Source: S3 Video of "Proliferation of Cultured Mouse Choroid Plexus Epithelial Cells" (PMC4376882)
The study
The authors grow primary choroid plexus epithelial cells from mouse pups (postnatal day 4 to 10) and use cell-cycle reporters, EdU labelling and live imaging to test how the cells respond to a scratch wound and to the growth factors IGF-1 and EGF.

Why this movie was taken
It is part of the scratch assay without stated growth factor treatment. A confluent monolayer from double transgenic Fucci mice, pre-treated with Ara-C to remove dividing non-epithelial cells (about 90–95% pure), was scratched with a 2 mm microspatula, washed and given fresh medium. Nuclei report cell-cycle phase: red is mKO2 (G0/G1), green is mAG1 (S, G2 and M), and orange is both together (S phase). Fluorescence is overlaid on a grey bright-field image. Single panel, confocal, 10X objective; scratch borders are not marked. Methods give 15- or 20-minute intervals; the printed clock runs from 0 to about 24 h 15 min. Scale bar 100 µm.

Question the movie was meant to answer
What do cells in and around a scratch do over about a day, and does their cell-cycle reporter colour change, where and when?

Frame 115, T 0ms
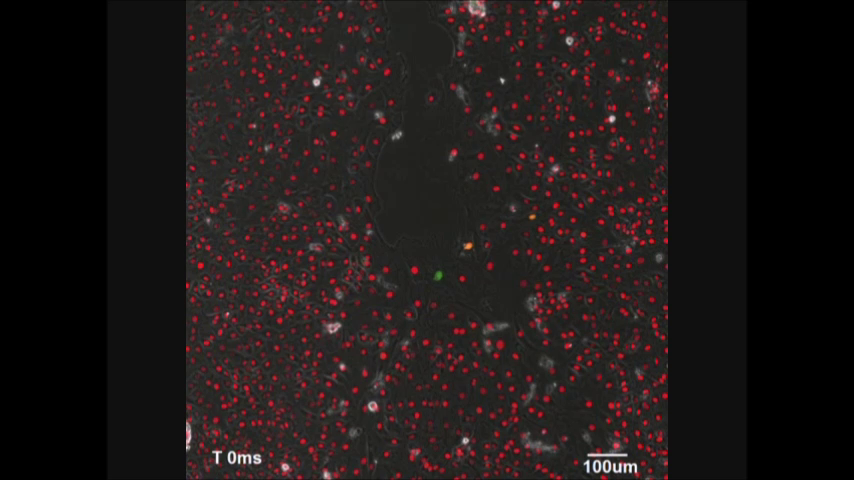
Choroid plexus epithelial cells normally form a tight-junction-sealed sheet that secretes cerebrospinal fluid and separates it from blood; in other work, the mature epithelium renews very slowly. The scratch removes neighbours and contact, testing whether the survivors merely spread and migrate into the space or also re-enter the cell cycle. In the Fucci system, the mKO2-tagged Cdt1 fragment accumulates in G0/G1 and is destroyed as S phase proceeds, while the mAG1-tagged geminin fragment persists from S through M until APC/C degrades it. mKO2 alone cannot distinguish a resting cell from one advancing through G1.

The sheet is now almost wholly in G0/G1: hundreds of nuclei carry only mKO2. The wound is an open, cell-free gap, bordered partly by thin, smooth cell margins that are probably lamellae already spreading. Nuclei are sparser around its lower end than in the packed sheet, so cells there are either more spread or were partly lost. Nearby, one nucleus shows mAG1 alone (S/G2/M) and two show both reporters (early S or the G1/S transition). Since quiescent cells usually need many hours to reach S phase, these three were probably cycling before the scratch, unless filming began late; they could also be residual non-epithelial cells.

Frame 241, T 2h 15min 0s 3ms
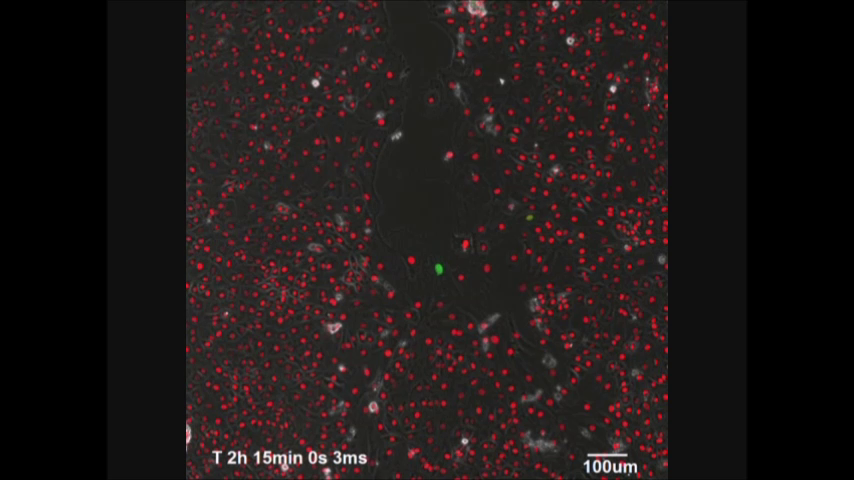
The wound response is still local: a few cells at the lower margin shift roughly 15–25 µm toward the gap, while the opening barely narrows. Almost all nuclei keep mKO2, and none newly switches on mAG1, so injury has not produced visible S-phase entry within about two hours, as expected if quiescent cells need longer to prepare.

The three marked cells diverge. The double-positive cell farther into the right-hand sheet steadily loses mKO2 and keeps mAG1, fitting progress through S phase as CRL ligases, chiefly SCF-Skp2 for this reporter, destroy the Cdt1 fragment. The mAG1-only nucleus grows brighter, consistent with geminin reporter accumulating through S/G2.

The double-positive cell at the wound edge does the reverse. Its mAG1, which fills the same nuclear outline as mKO2, fades from about 1 h and is gone by 2 h 15 min, while mKO2 holds steady. A cell moving forward through S phase should lose mKO2 first, so my early-S reading is doubtful. APC/C-Cdh1 has perhaps switched back on and cleared the geminin reporter, returning the cell to a G1-like state; the nucleus stays single and no division is visible. Bright material clings to the cell, but its stable mKO2 gives no sign of death.

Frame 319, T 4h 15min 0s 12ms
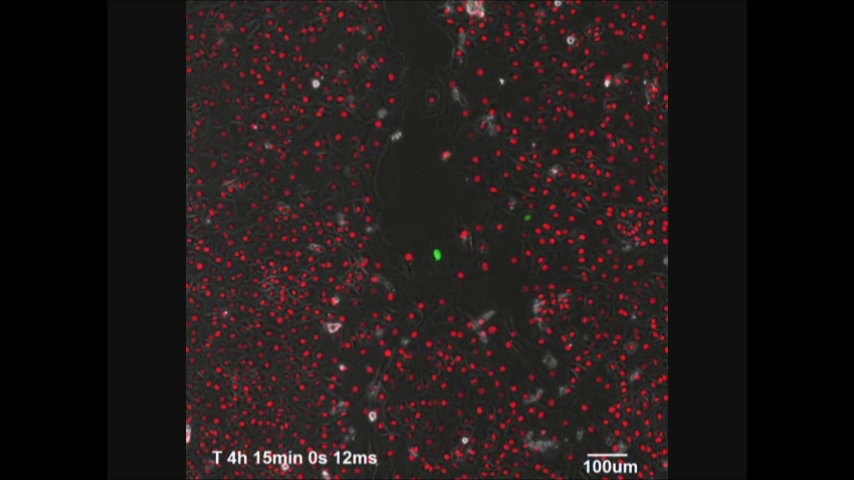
Migration into the wound is under way, without any recruitment into S phase: cells at the lower margin advance while almost every nucleus keeps mKO2 and none newly gains mAG1. The strongly mAG1-positive cell leads, moving about 35 µm into the gap in two hours with no sign of mitosis, so being in S/G2 does not stop it from crawling. Its mKO2-positive neighbours move about 10–25 µm, while cells farther back and along the upper left margin barely shift. This fits lamella-driven movement by cells with free edges, probably via Rac and actin, rather than pressure from new cells.

The double-positive cell in the right-hand sheet finishes losing mKO2 by about 3 h 15 min and stays dimly mAG1-positive, confirming its passage into S phase.

The edge cell that lost mAG1 keeps steady mKO2 and moves about 25 µm toward the gap with its nucleus intact, so it is probably alive and crawling in a G1-like state, though it could be carried passively by neighbours.

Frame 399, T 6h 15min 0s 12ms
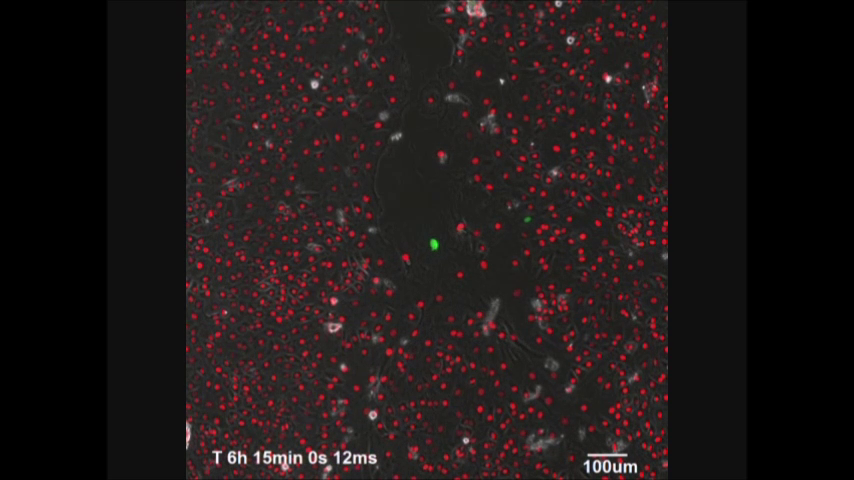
The wound is still closing by uneven crawling of individual cells rather than by a sheet advancing together or by new cells. The strongly mAG1-positive cell remains the leader and moves steadily about 25–30 µm farther into the gap. One mKO2-positive cell on the right side of the lower margin advances about 20 µm, its left-hand counterpart only about 5–10 µm, and the smooth upper left margin stays put. Such unequal speeds suggest that these cells are only loosely coupled, probably because the scratch weakened their junctions, though differences in adhesion to the substrate could do the same.

After six hours no additional nucleus switches on mAG1, so recruitment into S phase is still not visible; mKO2 would hide any cells preparing in G1. The leader shows neither rounding nor division, as expected if S plus G2 takes many hours. The dimmer mAG1-positive cell barely moves or brightens, so its S phase may be slow or stalled, or it may simply express less reporter.

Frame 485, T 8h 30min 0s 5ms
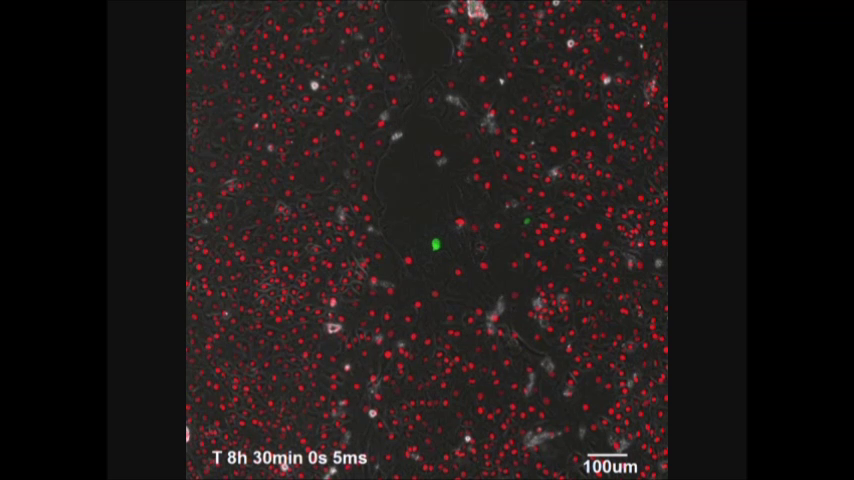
Closure now depends more on spreading across the narrow part of the wound than on the former leader. The isolated mKO2-positive cell in the upper neck barely moves its nucleus, yet thin margins now appear to cross from it to the opposite side. It has probably extended a lamella that bridges the neck and splits the gap in two, showing how a G0/G1 cell can cover bare substrate without dividing.

The strongly mAG1-positive cell nearly stops, shifting only about 5 µm after its earlier steady advance. It could be losing traction or polarity, or remodelling adhesions in late G2, as cultured cells do before mitosis in other work; it has not rounded or divided. Several mKO2-positive cells along the lower and right margins still creep about 10–15 µm toward the gap.

No further nucleus gains mAG1, so even 8.5 hours after filming began, recruitment into S phase remains undetected. The dim mAG1-positive cell is essentially unchanged.

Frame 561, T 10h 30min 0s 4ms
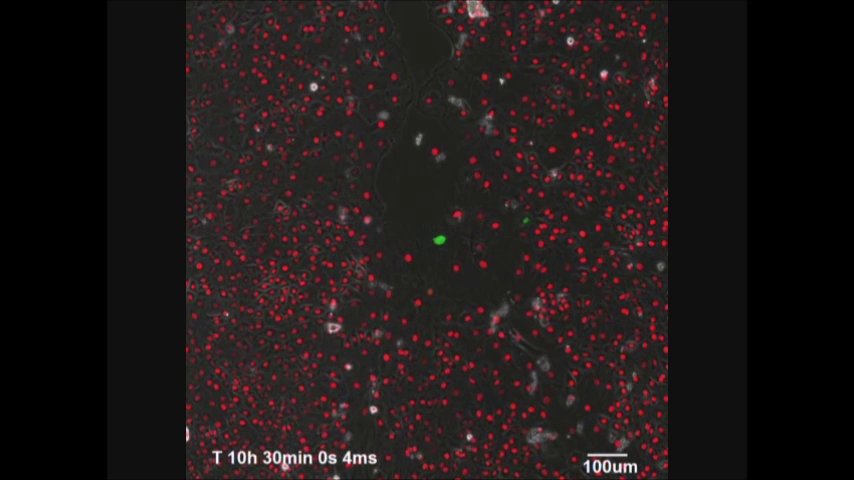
A first cell now appears to enter S phase after the scratch: in the sparse sheet behind the lower margin, one nucleus that carried only mKO2 gains a weak mAG1 signal by about 9 h 45 min and keeps both reporters. Its Cdt1 fragment is not yet cleared, while geminin reporter accumulates as APC/C-Cdh1 switches off, as expected at the G1/S transition. The delay fits a cell leaving quiescence after losing neighbours or spreading out, perhaps through YAP or growth-factor signalling. One cell cannot establish that the wound caused it, and it could be a residual non-epithelial cell. It also creeps about 10–15 µm, mostly sideways along the wound margin, so cycle entry and movement coexist.

The strongly mAG1-positive cell advances only about 10–15 µm, while its nucleus turns from lengthwise to crosswise. This suggests that it is repolarising rather than entering mitosis, since it does not round up. Neighbouring margin cells shift about 10 µm or less, the neck bridge persists, and the dim mAG1-positive cell is unchanged.

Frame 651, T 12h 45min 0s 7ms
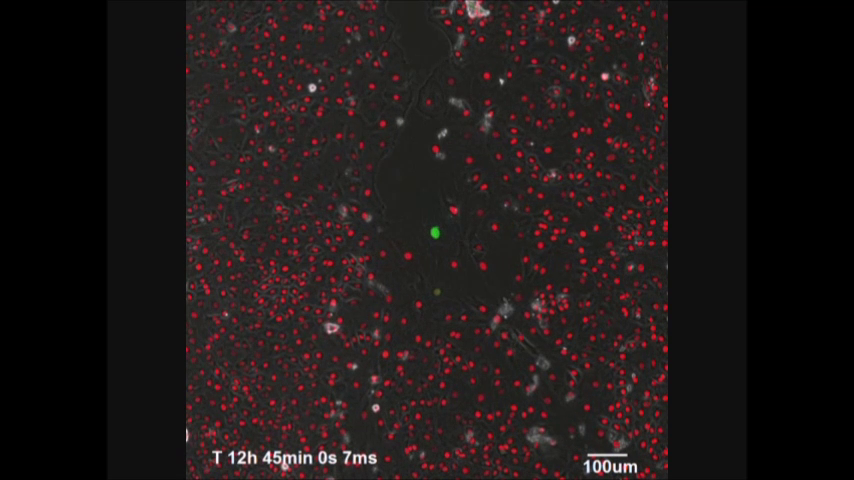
The cell cycle now moves on in the few engaged cells while the rest of the sheet stays in G0/G1. Behind the lower margin, the cell that recently gained mAG1 loses about half its mKO2 as mAG1 rises to match it, which supports true S-phase entry with Cdt1 clearance under way but unfinished. It also shifts about 15–20 µm, mostly sideways along the wound edge.

The dim mAG1-positive cell in the right-hand sheet very probably enters mitosis, about eight hours after clearing mKO2. Its mAG1 is compact and nuclear at 11 h 45 min; by 12 h the cell has rounded to roughly 30 µm and, most clearly in the fluorescence-only version of this field, the reporter fills the whole cell. It vanishes by 12 h 30 min as the cell flattens. This sequence fits nuclear envelope breakdown releasing the geminin fragment, then APC/C destroying it. No daughter pair can be seen, because neither reporter marks a cell just after division, so failed cytokinesis remains possible. S phase in this cell was therefore not stalled.

The leader advances about 20 µm and turns its nucleus lengthwise again, consistent with repolarised migration. It remains strongly mAG1-positive, undivided after more than 12 hours.

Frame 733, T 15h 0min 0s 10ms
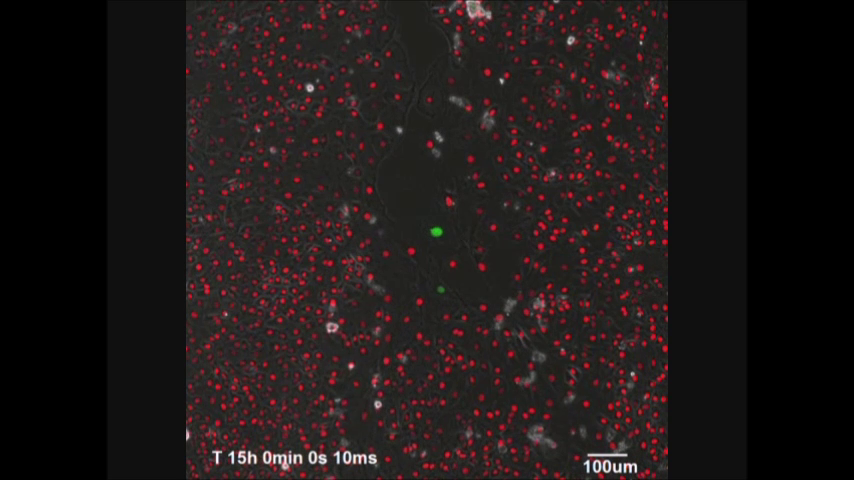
The cell behind the lower margin now completes its passage into S phase: its mKO2 fades through about 13 h 45 min to 14 h, leaving mAG1 alone, slightly brighter by 15 h. Clearance of the Cdt1 fragment thus takes roughly four to five hours from the first mAG1, as S-phase ubiquitin ligase activity overtakes reporter synthesis. The cell still creeps about 10–15 µm.

The strongly mAG1-positive leader stalls, shifting only about 5–10 µm, while its nucleus turns crosswise, lengthwise and crosswise again. Such turning without travel weakens my link between nuclear orientation and repolarised migration; cytoskeletal forces probably rotate or reshape the nucleus as protrusions compete. It remains undivided.

The former double-positive edge cell, still carrying steady mKO2 and now with an irregular nucleus up the right margin, advances about 25 µm, and others move 10–15 µm. It is therefore alive and among the most persistent crawlers. With no new mAG1-positive nucleus, closure still rests on G0/G1 cells crawling.

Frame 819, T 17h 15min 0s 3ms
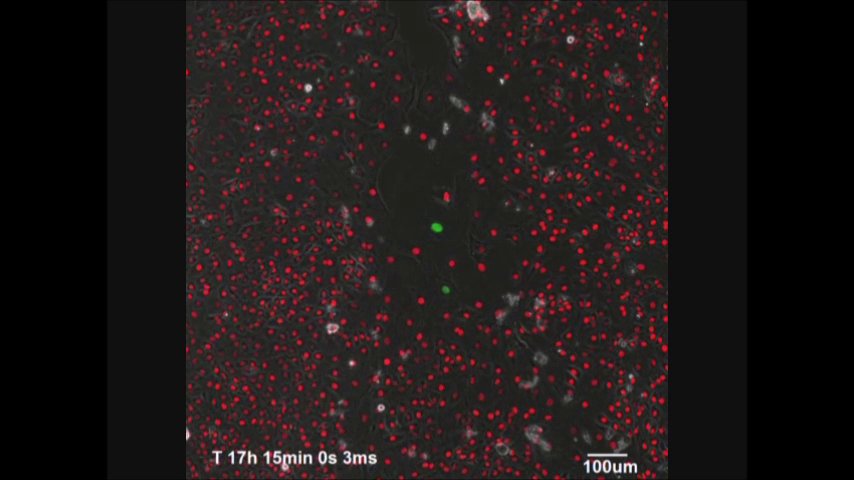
Closure continues through crawling G0/G1 cells, and the neck of the wound is now the most active site. The mKO2-positive cell on its lower right side moves about 25 µm up and across toward the existing bridge. Bright fragments around it shift too, some by 15–25 µm, probably because they stick to its lamella or to neighbouring ones and are dragged along. The neck is thus being covered from more than one cell, without division. Several mKO2-positive cells at the lower margin move about 10–15 µm.

The cell that entered S phase behind the lower margin gradually brightens in mAG1 and shows no mKO2, as expected while APC/C-Cdh1 stays off and the geminin reporter accumulates. It shifts about 10 µm sideways.

The strongly mAG1-positive leader gains only about 10 µm as its nucleus keeps changing orientation. More than 17 hours without division makes a prolonged S phase or G2 arrest plausible, perhaps from DNA damage, though Fucci cannot distinguish these. No further nucleus visibly gains mAG1.

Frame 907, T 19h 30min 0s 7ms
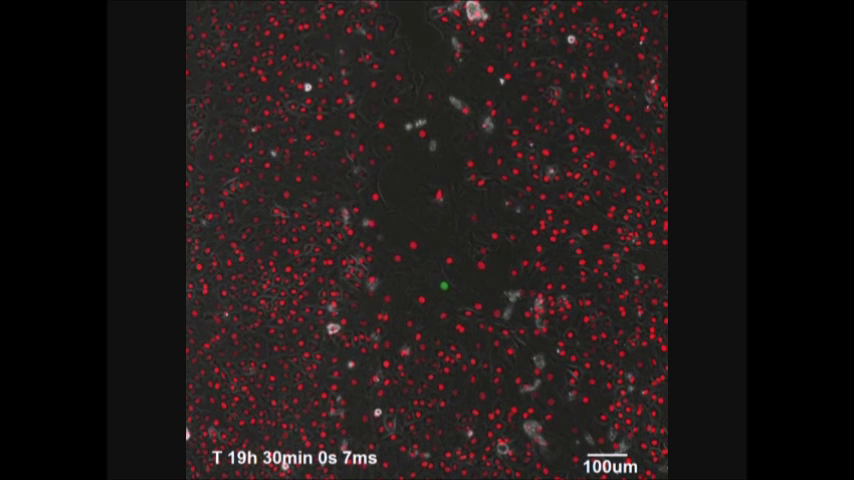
The long-arrested leader appears to leave its S/G2 state without dividing. Its mAG1 starts to fall at about 17 h, is down to half by about 18 h 15 min, barely detectable by 19 h and gone by 19 h 30 min. The nucleus stays single and almost in place as it dims, with no rounding or daughter pair, unlike the cell in the right-hand sheet whose reporter dispersed abruptly through a rounded body. Premature APC/C-Cdh1 activation could destroy the geminin fragment; in damaged G2 cells, p21 and APC/C-Cdh1 drive such an exit into senescence [PMC5418196], and prolonged G2 checkpoint signalling can lead to mitosis skipping [PMC4979019]. No mKO2 has clearly returned yet, so death remains possible. Bleaching is unlikely, since the other mAG1-positive cell stays bright, still apparently in S/G2.

Where the right-hand cell rounded at 12 h, a very faint mKO2 nucleus begins to show in the fluorescence-only version, as expected if a cell there survived mitosis and rebuilds its Cdt1 reporter in G1.

Nearby mKO2-positive cells shift about 10–20 µm, and a fragment moves roughly 60 µm across the neck, probably dragged by a lamella or its actin flow. No new nucleus gains mAG1.

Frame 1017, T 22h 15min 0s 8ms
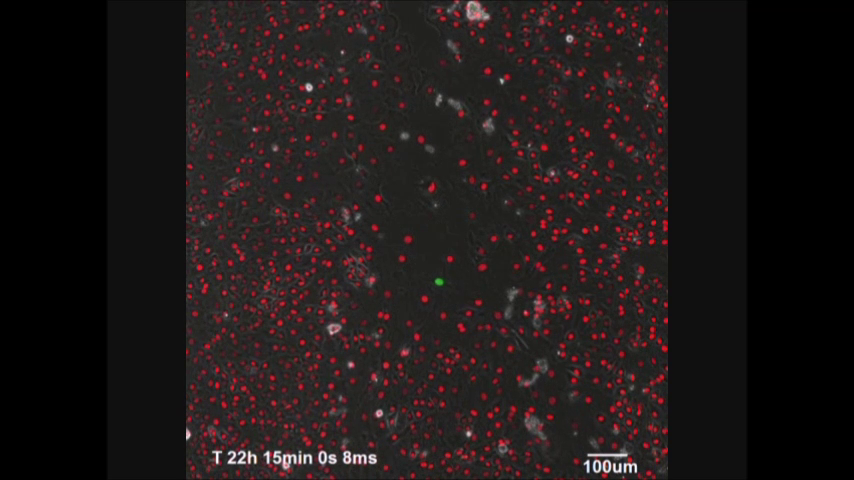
The former leader now begins to rebuild its G0/G1 reporter. In the fluorescence-only version of this field, a single dim mKO2 nucleus appears at about 20 h 45 min just where the last trace of its mAG1 lay, and slowly strengthens; in the overlay it is barely visible at 22 h 15 min. The cell is therefore probably alive and has passed from S/G2 into a G1-like state without mitosis, presumably with replicated DNA if it had finished S phase. The right-hand cell that rounded at 12 h follows the same route after mitosis: a dim, elongated mKO2 nucleus is now clear at its site, though a daughter pair cannot be resolved.

The main part of the gap loses its smooth free margins, and fine cell texture spreads over it although nuclei stay sparse, so thin lamellae from crawling G0/G1 cells probably cover most of it. Only the narrow upper part stays plainly open. The mKO2-positive cell with the irregular nucleus advances about 25 µm, and neighbours move about 10–20 µm. In the neck, a fragment moves back and forth, then crosses about 75 µm toward the right-hand cell, by drift or competing lamellae.

The remaining mAG1-positive cell stays bright, moves about 15–20 µm forward and becomes more oval without dividing, so it is still in S/G2 about 13 hours after mAG1 first appeared. No new nucleus gains mAG1.

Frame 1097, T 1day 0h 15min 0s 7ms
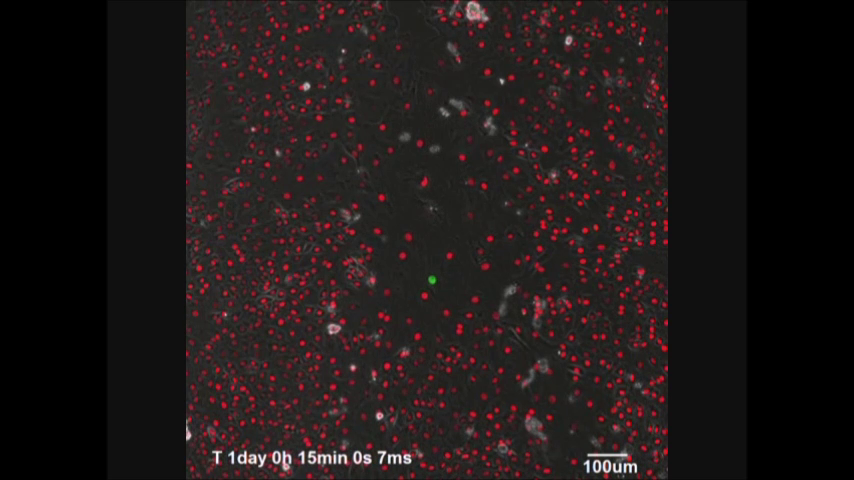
After a day the main part of the wound has no clear free margin left, and sparse, spread G0/G1 cells probably cover it with thin lamellae; only the narrow upper remnant still looks bare. Crawling continues: the mKO2-positive cell with the irregular nucleus advances about 20–25 µm up and across the wound, keeping its indented nucleus, and several others shift roughly 5–15 µm.

The former leader's mKO2 keeps rising, still far below that of its neighbours, in one undivided nucleus that has moved roughly 40 µm since its mAG1 faded. It now lies among the fine processes and bright specks behind the irregular-nucleus cell, so those processes may be its own. This strengthens the case for slippage from S/G2 into a G1-like state, and argues against death. The right-hand cell's dim mKO2 nucleus also brightens.

The remaining mAG1-positive cell moves about 15–20 µm sideways, and its nucleus rounds from oval by about 23 h 15 min. It stays bright and single about 15 hours after mAG1 first appeared, so it is still in S/G2. The rounding could precede mitosis or simply reflect relaxed tension; no division is visible.

Across the movie, only one nucleus clearly switches from mKO2 to mAG1 after filming begins, behind the wound margin. Recruitment into S phase is therefore rare here, and one cell cannot show that the scratch caused it.

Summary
Cultured choroid plexus epithelium repairs the gap mainly through uneven crawling and spreading of G0/G1 cells. At time 0, nearly all nuclei carry only mKO2, and three carry mAG1, two of them with mKO2. Margin cells advance within about 4 h, led by a strongly mAG1-positive cell. By 8 h 30 min, thin margins probably bridge the neck. The double-positive cell in the right-hand sheet clears mKO2 by about 3 h 15 min, rounds at 12 h as its mAG1 disperses through the cell, loses it by 12 h 30 min, and dim mKO2 returns there from about 18 h, which fits mitosis and return to G1. Behind the lower margin, one mKO2-positive cell gains mAG1 by 9 h 45 min, clears mKO2 by about 14–15 h and remains undivided. The leader's mAG1 fades between about 17 h and 19 h 30 min without visible division, then its single nucleus slowly regains mKO2 from about 20 h 45 min. By about 22 h, the main gap has lost its smooth free margins and is probably covered by thin lamellae, with few nuclei; only the narrow upper part still looks open at 24 h 15 min.

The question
The movie answers partly. Cells near the scratch migrate and spread into it, as the frames at 0, 6 h 15 min, 12 h 45 min, 17 h 15 min and 24 h 15 min show, while almost all keep mKO2. Reporter changes are rare: among roughly a thousand nuclei, one cell clearly passes from mKO2 through both reporters to mAG1, in the sparse zone behind the lower margin (12 h 45 min and 17 h 15 min). Three cells that began with mAG1 lose it in three different ways: early fading with mKO2 kept, probable mitosis, and slow fading without mitosis. No daughter pair is clearly seen. Wounding is therefore followed by little visible S-phase entry here, but one field without an unwounded control cannot show cause, and later entry would be missed.

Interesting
The leader loses mAG1 gradually while its nucleus stays single, then regains mKO2. This fits exit from S/G2 into a G1-like state without mitosis, perhaps after DNA damage from culture, Ara-C or imaging. Confidence in the reporter sequence is high, in skipped mitosis moderate, in the cause low. A histone marker with DNA content, p21 and γH2AX staining would test it.

The double-positive edge cell loses mAG1 by 2 h 15 min. It is the cell with the irregular nucleus, which travels roughly 200 µm by 24 h 15 min, so it did not die. Its mAG1 filled the nucleus, which argues against attached autofluorescent debris; APC/C may have reactivated before S phase was established. Confidence is high for identity, low for cause. EdU and a CDK2 activity sensor could test this.

The sole new S-phase entry occurs among widely spaced cells. Low density may release YAP-driven cycling, or this may be a residual non-epithelial cell. Confidence is low. Patterned densities, YAP inhibition and transthyretin or cytokeratin staining would test it.

